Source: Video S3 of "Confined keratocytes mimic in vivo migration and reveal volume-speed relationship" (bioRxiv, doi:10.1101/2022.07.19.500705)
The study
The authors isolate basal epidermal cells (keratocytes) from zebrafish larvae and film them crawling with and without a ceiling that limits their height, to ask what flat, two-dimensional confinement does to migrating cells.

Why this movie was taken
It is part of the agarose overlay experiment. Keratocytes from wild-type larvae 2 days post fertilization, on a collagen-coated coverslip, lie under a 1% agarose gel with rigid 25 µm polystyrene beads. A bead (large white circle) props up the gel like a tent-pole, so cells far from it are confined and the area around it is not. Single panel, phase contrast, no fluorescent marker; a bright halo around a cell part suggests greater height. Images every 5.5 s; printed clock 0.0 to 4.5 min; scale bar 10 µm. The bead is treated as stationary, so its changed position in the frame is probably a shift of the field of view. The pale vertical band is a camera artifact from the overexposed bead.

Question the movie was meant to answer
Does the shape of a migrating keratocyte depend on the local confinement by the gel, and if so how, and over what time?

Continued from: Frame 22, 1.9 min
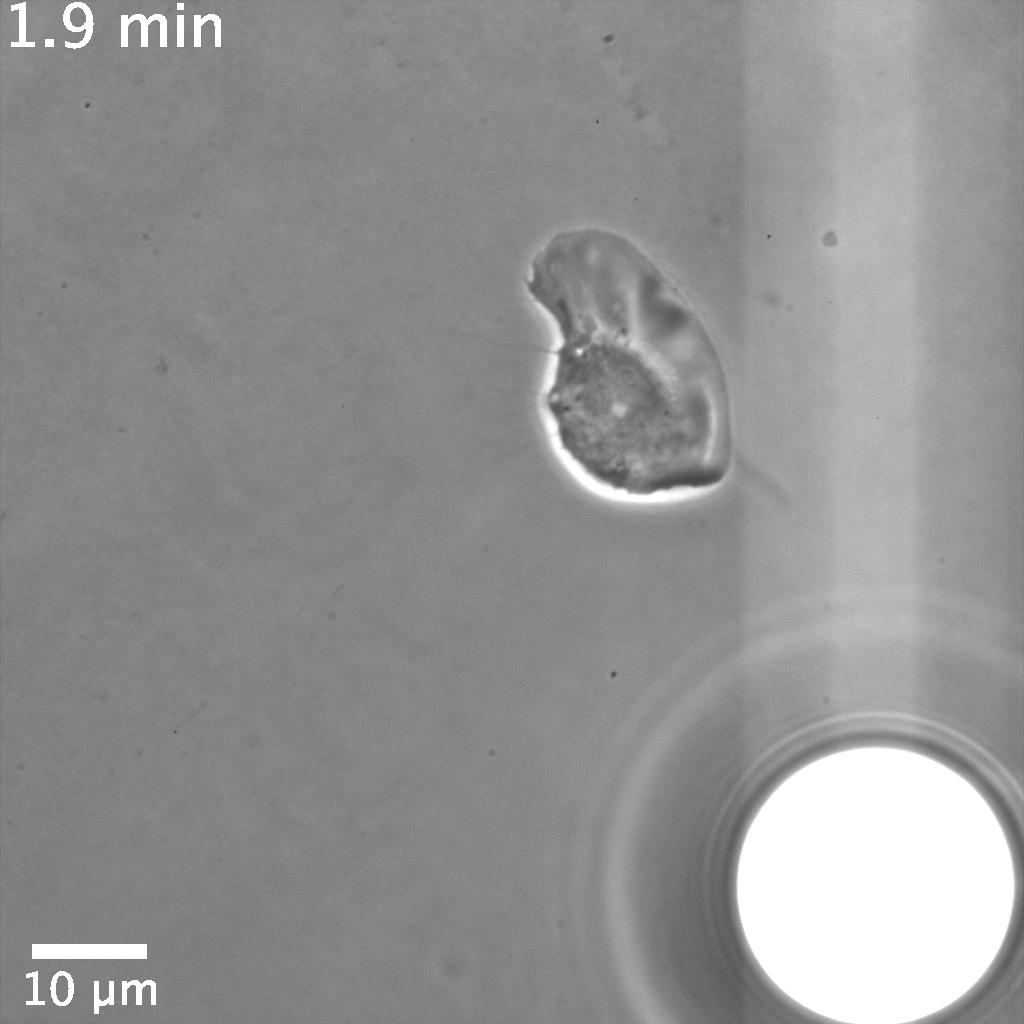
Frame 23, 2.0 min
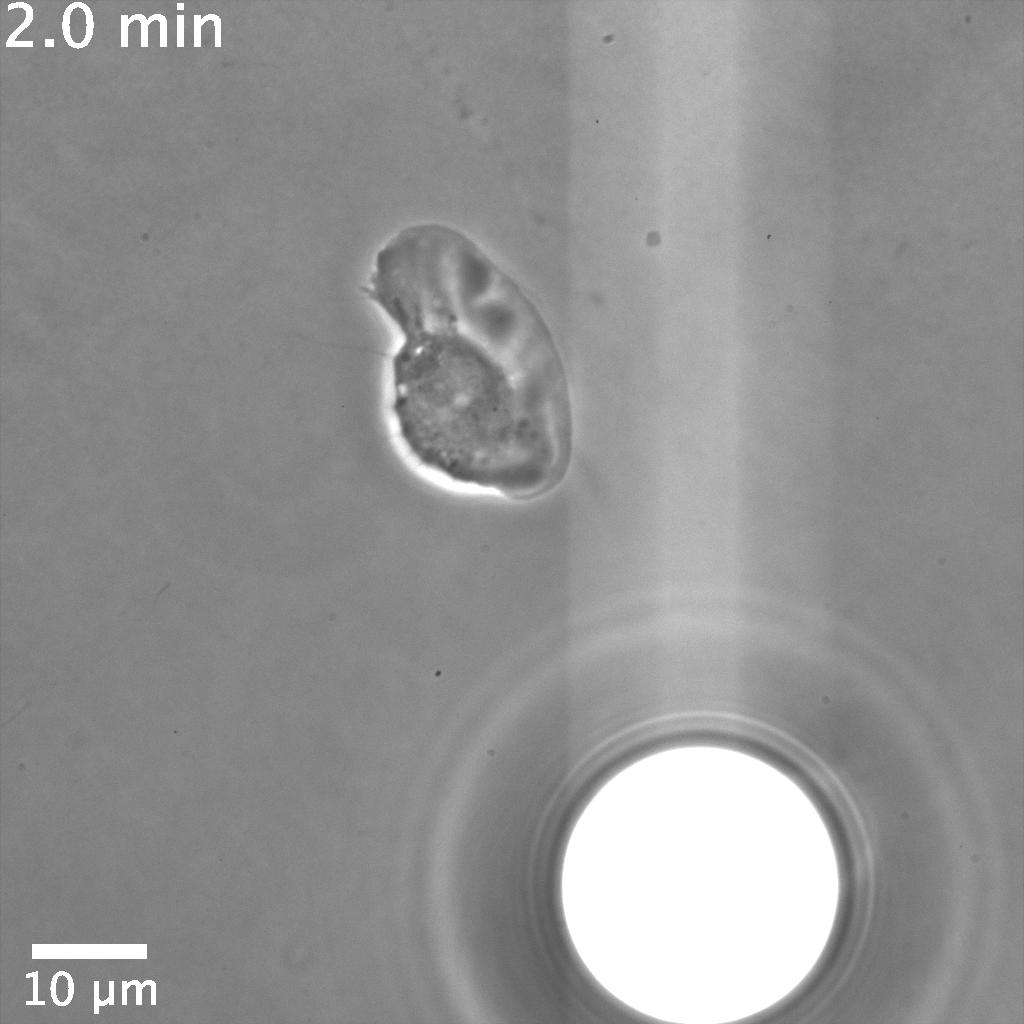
The keratocyte is pushing thin lamellipodium back out around its bead-side corner while it crawls on. The sharp corner I described last time softens in about 5.5 s: the margin there moves outward by roughly 1 µm, its bright halo fades, and the body's dark edge is now set inside a clear, low rim. Renewed actin-driven protrusion, or relaxation of local contraction, would explain this. The earlier pull-in was therefore a brief fluctuation.

Measured against the bead, the leading edge advances about 1.4 µm, the bright granules about 1.2 µm and the rear about 1.5 µm, near 0.25 µm/s, so protrusion and retraction stay matched. A fibre still trails from the concave rear, and the halo remains strong along the body's rear. The granules stay in a compact oval, more clearly separated from the lamellipodium.

The body comes only a fraction of a micrometre nearer the bead, so new headroom is unlikely to be driving such a rapid change.

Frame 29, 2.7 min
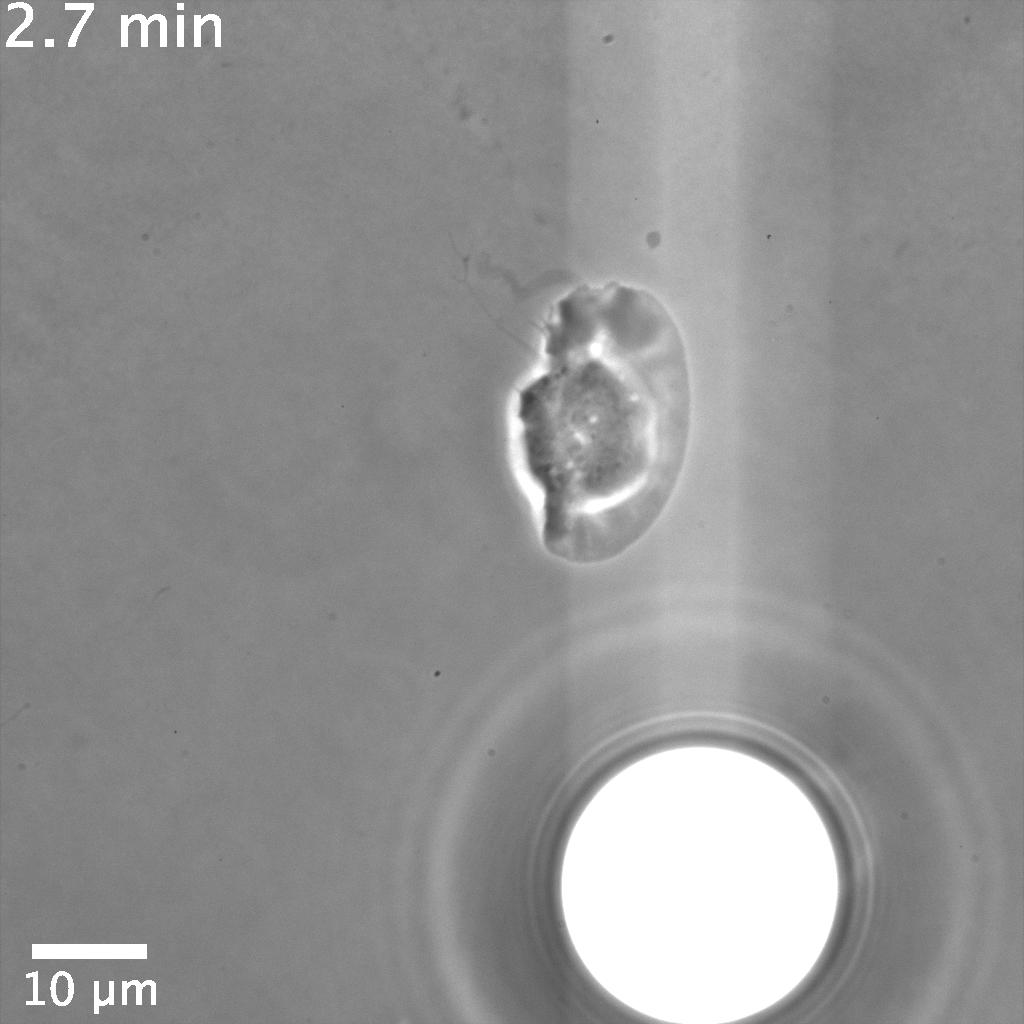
The keratocyte turns toward the bead while it separates a discrete, taller-looking body from its lamellipodium. Its path bends by roughly 30° in about 40 s as its two wings behave in opposite ways. The far wing ruffles, scallops and pulls in by about 5 µm, leaving thin branched retraction fibres as adhesions probably release under contraction, while the bead-side margin extends by a similar amount. In turning keratocytes elsewhere, the lamellipodium also becomes left-right asymmetric (PMC10449835), but whether this redistribution causes the turn here is a guess.

Between about 2.2 and 2.5 min a bright band appears along the body's front and then wraps its bead-side flank, and it persists, consistent with a steeper height step, though it does not say how tall the body is. The granules gather inside it, and thin lamellipodium surrounds the body's front and bead side. The leading edge and the body's rear both travel about 10 µm (roughly 0.25 µm/s).

A thicker thread that the cell has crawled over reappears behind it, kinked and displaced by several micrometres, probably dragged by the cell's traction.

The body's centre is about 6 µm nearer the bead, roughly 28 µm from its edge. This fits rounding with headroom, although the wing's collapse coincides and could also drive it.

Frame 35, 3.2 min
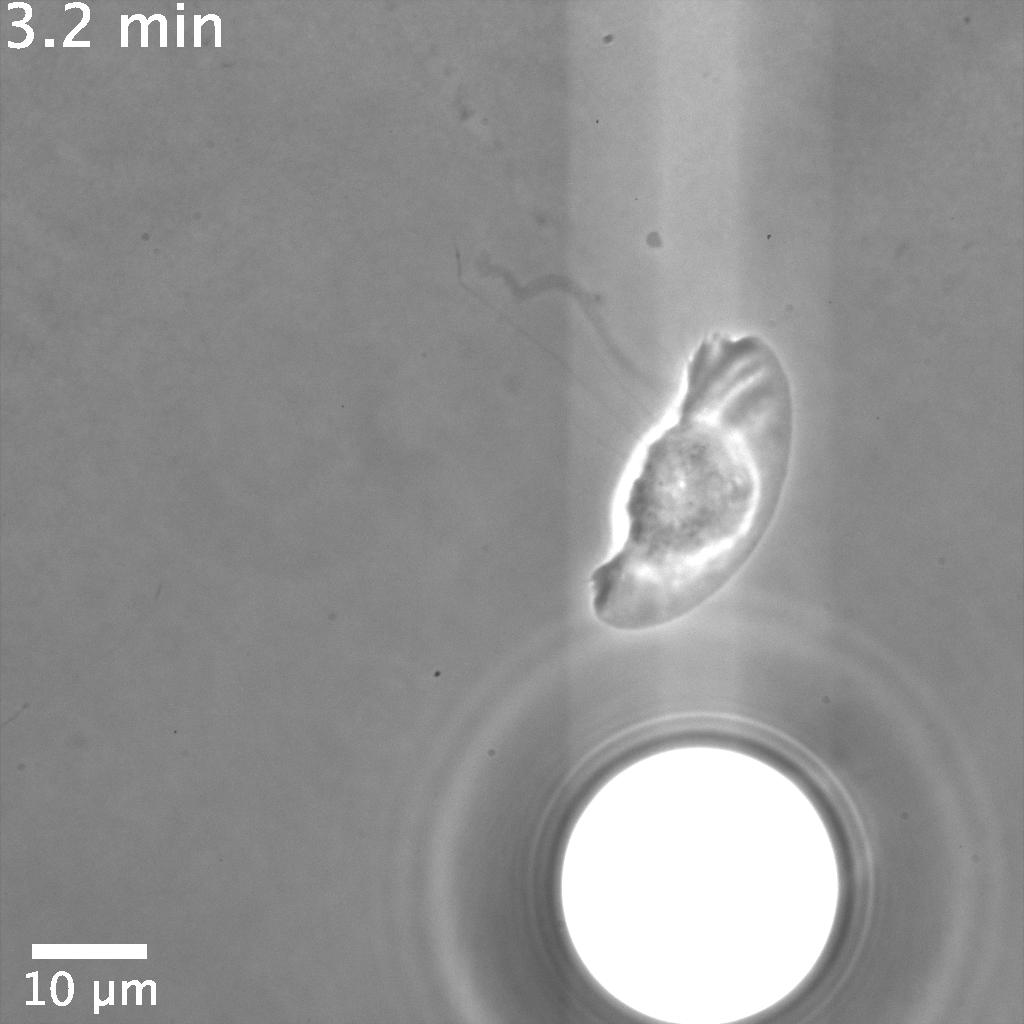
The keratocyte now takes on a near-canonical fan form: by about 2.9–3.0 min its granules form a nearly round mass ringed by a continuous bright halo, consistent with a taller body. Thin lamellipodium extends ahead of it and on both flanks. The cell narrows front to back by roughly 2–3 µm and widens to about 27 µm, with the front advancing about 9 µm and the rear about 11 µm in 33 s.

The far wing stops collapsing. Its patchy edge smooths and folds run toward the body, probably compressed or buckled membrane, while retraction fibres trail its rear. Rounding therefore continued without further wing loss, weakening that alternative.

The leading edge also turns toward the bead, perhaps because bead-side protrusion outpaces the far wing. The body centre comes about 6 µm nearer, some 22 µm from the bead's edge, strengthening the headroom explanation. After 3.0 min the body becomes slightly oval and its front halo blurs, so its shape still fluctuates.

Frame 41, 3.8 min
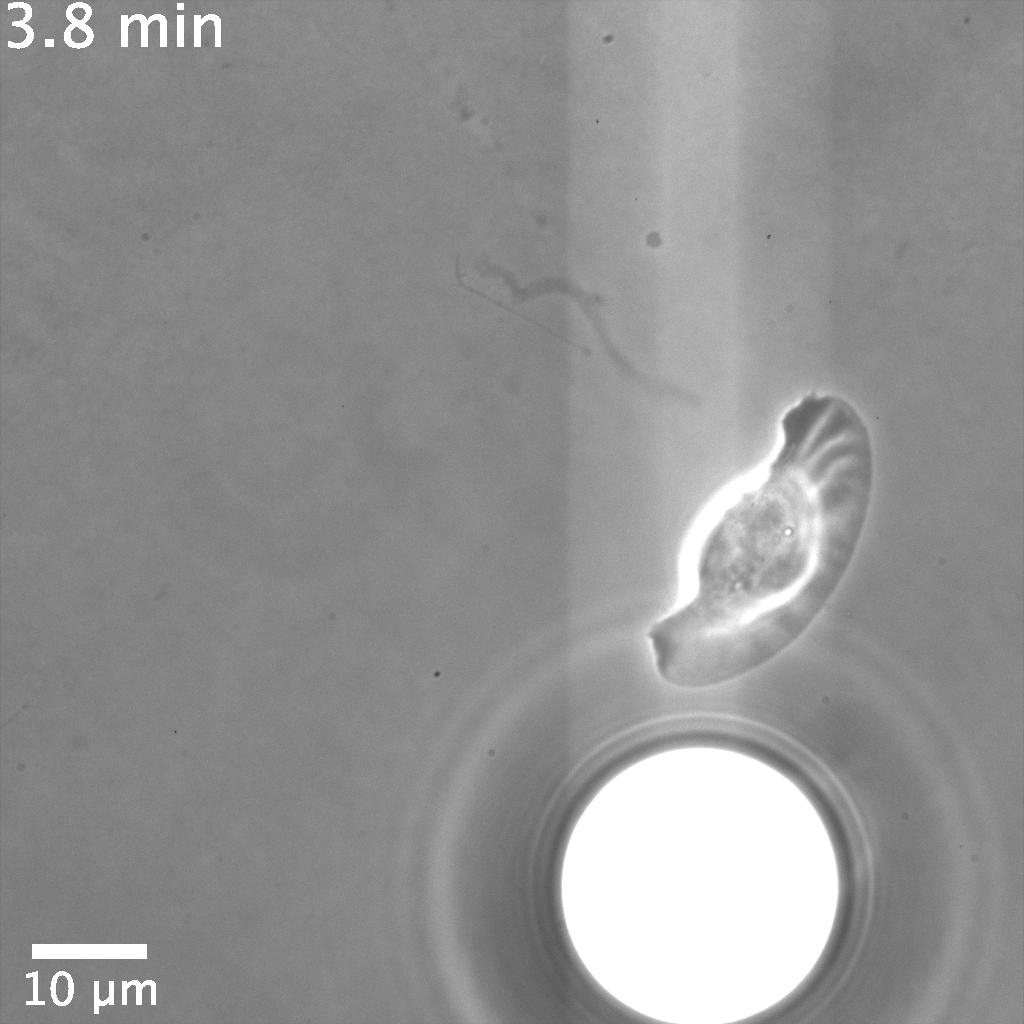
The keratocyte has settled into a fan with a compact, taller-looking body, and its rear now stands out most. The halo along the rear thickens steadily from about 3.3 min and the scalloped margin smooths into one curve, consistent with a higher, steeper rear face. Actomyosin contraction across the rear is the probable cause. The granular mass narrows front to back into an oval lying across the direction of travel, as in free keratocytes, so my "nearly round" body was transient. A small vesicle near its front changes contrast, probably by moving vertically.

The cell advances about 8 µm in 33 s (0.25 µm/s) while its width stays near 28 µm, so rounding brings no obvious change in speed. Folds deepen in the far wing, perhaps where contraction compresses the sheet; its retraction fibres mostly remain behind.

The body's centre is about 5 µm nearer the bead, roughly 17 µm from its edge. The persistently taller profile supports release from confinement, although gel height remains unmeasured.

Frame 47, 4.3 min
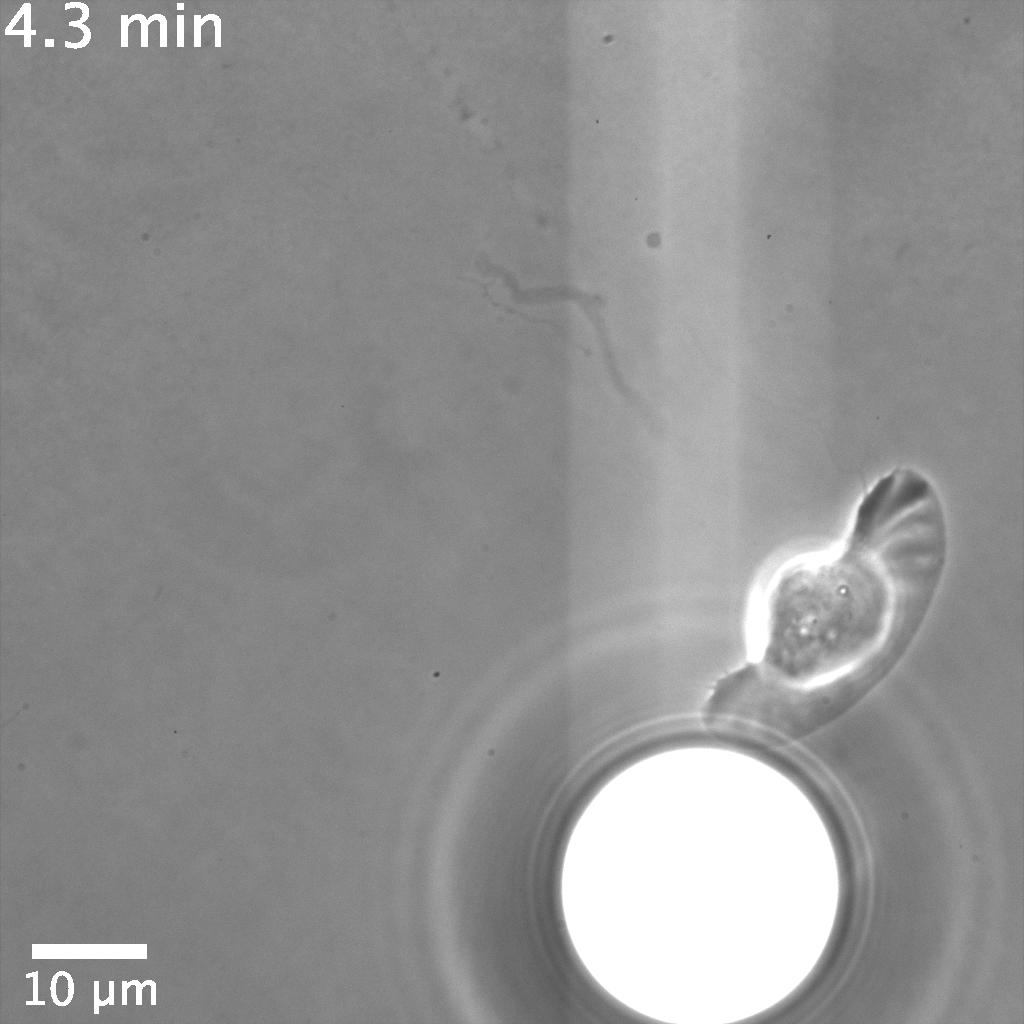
The keratocyte's body rounds up again and now bulges as a discrete lump behind its thin lamellipodium, close to the open-glass form. From about 4.0 min the granular mass shortens across the cell, from an oval roughly 15 µm long to a near-circle 10–11 µm wide by 4.3 min. A crisp bright band encloses most of it, consistent with a taller, steeper body, and both wings meet it at sharper indentations. Cortical actomyosin tension probably rounds the cytoplasm once the gel no longer presses on it. This corrects my previous note: the oval was not a settled shape.

Front and rear each advance about 8 µm in 33 s (about 0.25 µm/s), and overall width stays near 28 µm, so the body reshapes without altering the locomotor balance. The far wing keeps its folds and trailing fibres.

The body's centre is now about 14 µm from the bead's edge. Rounding with proximity again fits release from confinement, although contractile fluctuation may contribute and the bead's optical rings now overlap the bead-side wing.

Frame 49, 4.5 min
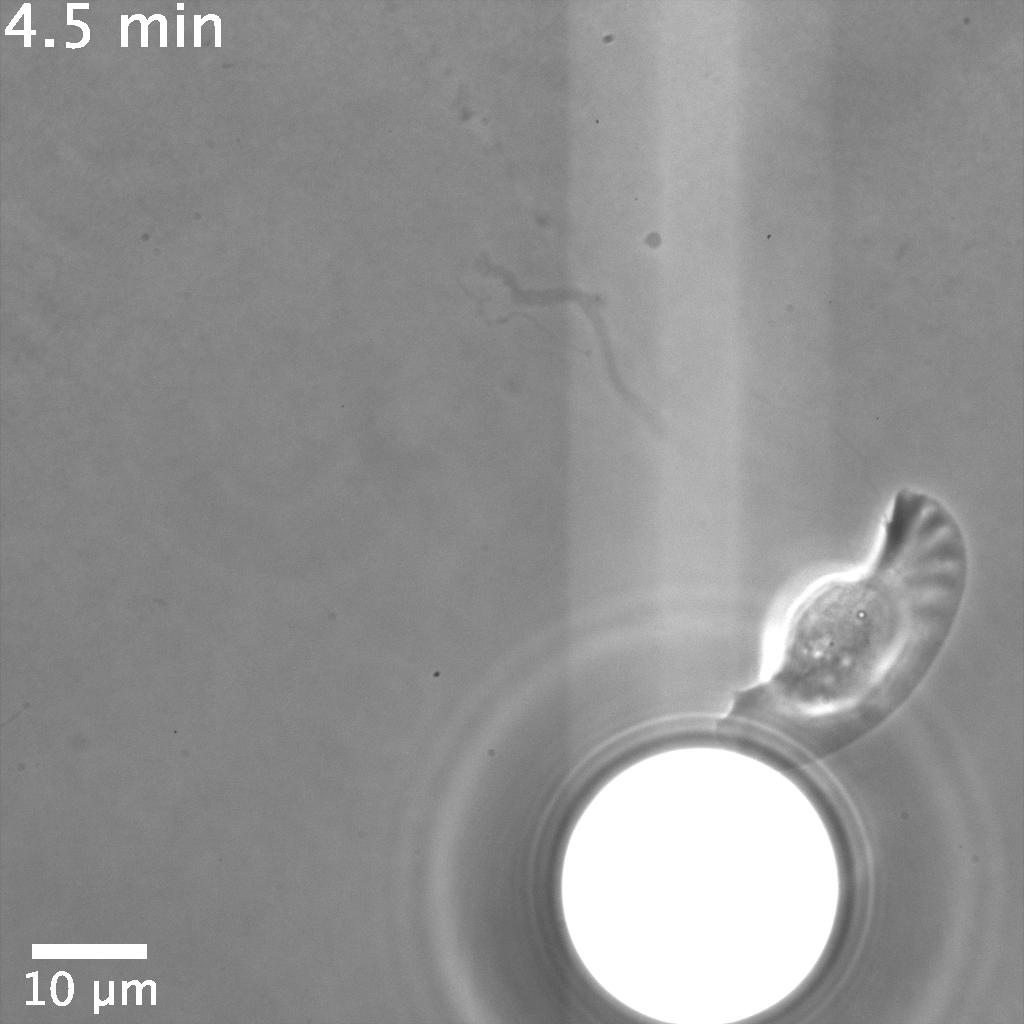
The keratocyte's body relaxes slightly from its near-circular shape even as the cell comes closer to the bead, so rounding still fluctuates around the fan form. Over about 11 s the granular mass lengthens again toward the bead side, and the bright band along its front blurs and fades beside the far wing, suggesting a gentler step there. The rear halo stays strong. Cytoplasmic flow or uneven cortical contraction could do this. The body's centre is only about 1.5 µm nearer the bead, so extra headroom cannot explain it.

The granules advance about 2.6 µm (0.24 µm/s), keeping the locomotor pace. Both wings draw in their rear margins, and the far wing's folds become more regular, probably as contraction buckles the sheet.

The lasting change lies in the whole outline. Over 4.5 min, one cell has gone from about 23–24 µm long and 20–21 µm wide, with its long axis along its path, to about 13 µm long and 27 µm wide, with its long axis across it, at broadly similar speed. That supports confinement-dependent shape, though gel height is unmeasured and no return under the ceiling is shown.

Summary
One keratocyte crawls by pushing an actin-driven lamellipodium forward while, probably, myosin contraction and adhesion release bring up its rear. At 0.0 min it is elongated along its path, about 24 µm long and 20 µm wide, and its granule-rich body is a long lobe tapering to a point, about 45 µm from the bead's edge, consistent with flattening under the gel. By 0.7 min the rear has caught up with the front and the lamellipodium has spread sideways, so the cell is about 18 µm long and 25 µm wide and its long axis lies across its path. From 1.0 to 2.0 min this wide outline persists while the body alternately spreads and gathers. From about 1.9 to 2.7 min the cell turns toward the bead, its far wing collapsing and its bead-side lamellipodium extending. Between about 2.2 and 3.0 min the body becomes a discrete mass ringed by a bright halo. By 3.2 min the cell is twice as wide as long, about 28 by 14 µm, and it keeps this fan form while the body fluctuates between oval and near-circular. The leading edge advances throughout at about 0.2–0.26 µm/s, and the body ends about 12 µm from the bead.

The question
Yes in direction, but one cell cannot prove it. Far from the bead the cell is elongated parallel to migration; nearer the bead it is wide and perpendicular to migration, with a compact, taller-looking body. Width-to-length ratio rises from about 0.9 to 1.4 by 0.7 min, 1.6 by 1.0 min and 2.0 by 3.2 min, at nearly constant projected area at first. The first switch thus takes under a minute and the full fan about 3 min. The reverse change in the same study's cell-confiner movie supports causation: as its ceiling comes down to 3 µm, a wide cell with a tall body flattens, then becomes narrow and elongated along its path over a few minutes. Body rounding is a weaker guide: here it fluctuates, and that flattened cell also keeps a round, bright-ringed granular mass. Gel height is unmeasured, the first switch happens while the cell as a whole comes only about 2 µm nearer the bead, and the cell never returns under the ceiling, so delayed rear release or spontaneous contraction may contribute.

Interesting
1. The cell seems to displace and kink a thread it crosses. The thread is smoothly curved at 0.7 min, but reappears kinked and shifted by about 7 µm behind the cell at 2.7 min, while nearby specks keep their position relative to the bead. A taut retraction fibre also has a free end by 3.7 min and then slackens. Both could reflect traction. Displacement: sure; cause: moderately. Test with labelled collagen and traction microscopy.

2. The path curves by roughly 90° toward the bead side, about 40° of it between 1.9 and 2.7 min as the far wing collapses. A headroom gradient could steer the cell, or its lopsided form could turn it intrinsically. Turn: sure; cause: unsure. Compare many cells, including mirror-image ones, under ceilings of measured slope.

3. Regular folds develop in the far wing while speed barely changes. The confiner-movie cell shows similar folds before its ceiling is lowered, so they may belong to the wide, unconfined form. Contraction may buckle the sheet without disturbing the locomotor balance. Folds: fairly sure; mechanism: guess. Image actin and height, and inhibit myosin II.

